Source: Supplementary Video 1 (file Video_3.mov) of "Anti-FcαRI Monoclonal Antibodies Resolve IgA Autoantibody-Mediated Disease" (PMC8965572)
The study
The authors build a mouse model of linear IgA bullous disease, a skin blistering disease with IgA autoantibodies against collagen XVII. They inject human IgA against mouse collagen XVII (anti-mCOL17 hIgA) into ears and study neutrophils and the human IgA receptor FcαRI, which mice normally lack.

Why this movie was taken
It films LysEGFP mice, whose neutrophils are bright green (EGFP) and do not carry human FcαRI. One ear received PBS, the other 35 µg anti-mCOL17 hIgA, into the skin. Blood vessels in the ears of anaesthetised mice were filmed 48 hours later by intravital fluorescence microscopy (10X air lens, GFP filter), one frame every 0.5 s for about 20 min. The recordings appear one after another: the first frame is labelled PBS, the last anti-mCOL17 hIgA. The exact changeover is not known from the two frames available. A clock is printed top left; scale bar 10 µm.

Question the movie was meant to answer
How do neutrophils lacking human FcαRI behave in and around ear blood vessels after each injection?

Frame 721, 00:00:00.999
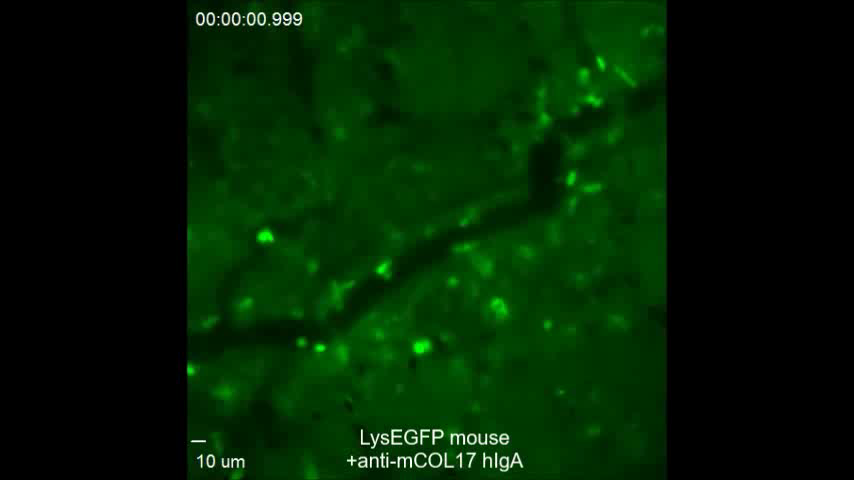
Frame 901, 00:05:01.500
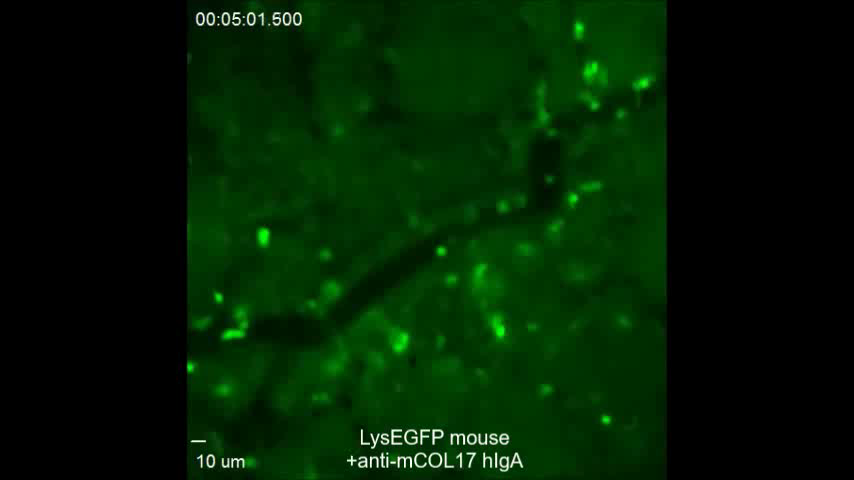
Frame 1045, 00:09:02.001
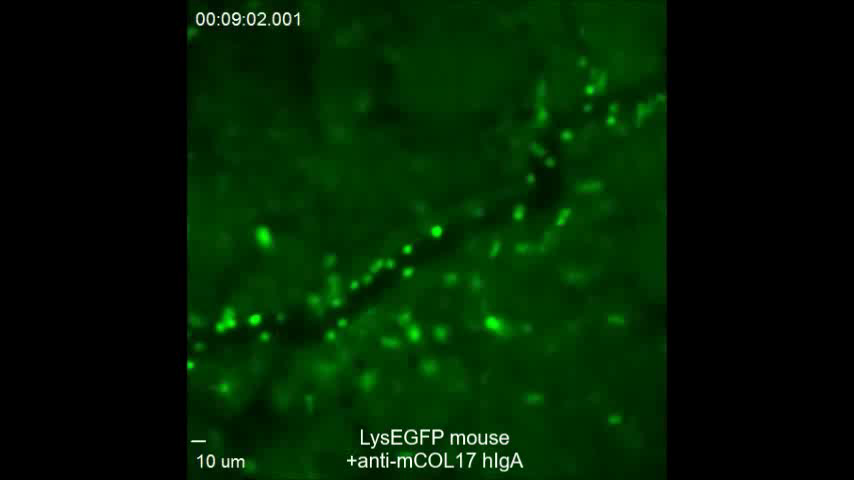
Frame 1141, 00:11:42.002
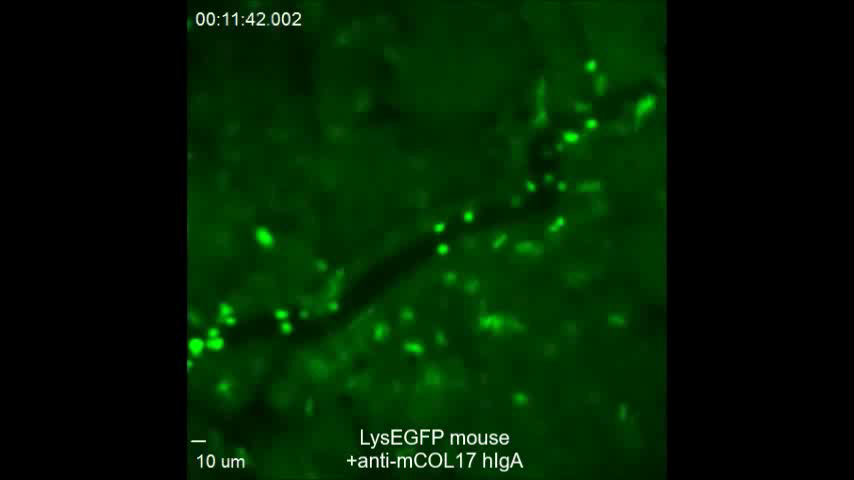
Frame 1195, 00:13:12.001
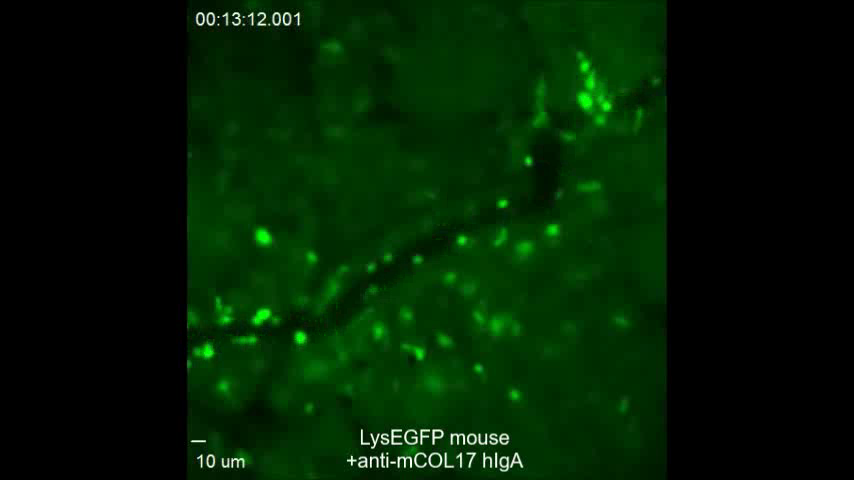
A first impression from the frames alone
Each neutrophil-bunching stretch has a dim, nearly fixed EGFP-positive cell beside it. Seen: dim cells lie outside the lumen from the first antibody frame. One is by the side-branch opening and appears to creep slowly until bright cells mask it. One irregular cell is above the gentler bend. One upright, elongated signal is near the branch junction. Neutrophils later bunch at these three places, while the straight segment between the bends has no such cell and is mostly rolled through. Known: in infected mouse skin, perivascular macrophages make chemokines and neutrophils tend to exit near them; the LysM reporter also marks some monocytes and macrophages. Inference: resident perivascular cells, which may sense IgA or complement without FcαRI, could set where the endothelium becomes sticky. Weak points are that there are only three sites, and the gentler-bend clumps often form on the wall opposite the dim cell.

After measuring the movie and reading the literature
Neutrophil pile-ups do not match dim green cells
In one filmed ear vessel, three dim green cells suspected of marking where neutrophils pile up do not line up with those places: one crawls away, one sits opposite and apart from the nearest pile-up, and one lies beside a nearly empty stretch.

First, what is missing. The idea needs cell identity, many venules and removal of the suspected cells. None can be run here. There is one antibody vessel without FcαRI, three named cells, and no independent repeat: two of the files are duplicates of the others.

What is seen: three dim EGFP signals and, nearby, stretches where bright neutrophils stay put. I traced the vessel and measured how often each stretch held signal for about 15 s or longer. The side-branch mouth is highest (0.66), then the upper junction (0.43), with smaller peaks at the two bends (0.23, 0.22). The straight run is nearly empty. Two further peaks (arc 341 and 550) are mostly one long-lasting signal each and may not be bunching.

The pairing fails. None of the three cells (0 of 3) starts at a residence peak. Cell A crawls about 15 µm and merges with the clump. Cell B changes shape, and its nearest clump is about 29 µm along and mostly on the opposite wall. Cell C is fixed, but beside it neutrophils rarely pause (0.03), and it coincides with a small branch in the authors' outline, so it may not be extravascular. About 29 persistent spots line the vessel, some beside the straight run. Slow neutrophils are not enriched next to these 29 spots (p 0.97), the eight brightest (p 0.72) or the named three (p 0.72), while planted sites are detected (p 0.002). Six other settings agree for the last two groups. Three sites give little power, so a weak effect is not excluded.

What sets the places is untested. Layout fits 4 of 5 features in this vessel (p 0.003), but these were picked after looking. Against it, one of three outlined branch mouths has almost no bunching, strict thresholds leave mainly the side-branch mouth, and the single branch in the FcαRI PBS vessel has none, for 2 of 4 branches in two vessels. I therefore hold layout at about 40%. Supply rises about fivefold, which explains growth but not place.

The source paper does not report positions; Figure 2 counts vessel-contacting cells and the text calls recruitment minimal. The nearest paper opened, PMC9672103, ties about 70% of neutrophil exit hot spots to mast cells and under 20% to macrophages, in muscle and for exit rather than bunching.

Conclusion: the match is best read as chance proximity in tissue full of EGFP cells. This speaks only for this vessel.

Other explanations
Macrophage-set stickiness (about 8%): for, nearness within 25-30 µm; against, 0 of 3 named cells at a peak, opposite-wall clump at B, no enrichment, and similar cells beside the empty run. Needs Ly6G, CD206 and vessel-wall labels, many venules, and removal of the cell; none can be run on these files.
Dim cells are neutrophils or monocytes, not resident macrophages: likely for A (about 60%, it crawls and merges); cannot tell for B and C. No marker.
C is inside a small branch vessel (about 40%): for, position in the authors' outline; against, hand-drawn, low resolution.
Luminal sites set by platelets or by neutrophils already stuck (about 20%): compatible with growing clumps, unlabelled.
Rising supply alone (contributes, about 70%): bright lumen fraction rises 0.034 to 0.175, which explains growth but not place.
Measurement artefact: merged clumps, crawling or fixed cells inside the strip and compression can create residence; likely at arc 341 and 550.

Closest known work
PMC9672103 (opened), nearest: in TNF-inflamed muscle venules, about 70% of hot spots where neutrophils cross the pericyte layer lie within 10 µm of perivascular mast cells and under 20% close to macrophages. Same: perivascular cell and neutrophil hot spots. Differs: labelled cells, abluminal exit, loss of function, not luminal bunching. Its macrophage figure speaks against the reader's idea.
PMC4859536 (opened): platelets set capture and exit sites in small venules.
PMC6008471 (opened): in vitro, adhesion peaks just after a vessel expansion; relevant to layout.
PMC13700212 (opened): retinal perivascular macrophages near exit sites; depletion gave no detected fall in neutrophils in one model.
PMC6107195 (abstract only): leukocyte adhesion toward the inner wall of a curved model.
The infected-skin macrophage paper the reader alludes to was searched for and not found. Nothing remains as new beyond an unmarked, unreplicated proximity.

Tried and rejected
Rejected: A as a fixed cell; drift as the cause of its motion; splices within the antibody part (only cut is frame 721); saturation (about 0.1% of pixels). Enrichment near persistent EGFP spots: none for 29, 8 or 3 sites. My first report's main title claim, that clumps form at branches: withdrawn, because the out-of-sample branch in the FcαRI PBS ear shows no peak, and one of three outlined branches here shows none. My earlier statement that the FcαRI PBS wall cell is a counterexample is also withdrawn: it lies at the frame edge and a finer profile gives 0.10 beside it. Cannot be run: cell identity, flow, depletion, replicate vessels. Limits: residence is a proxy, merged clumps are not resolved into cells, the axis was hand-traced, and the automatic tracker slips to neighbours for some other cells.

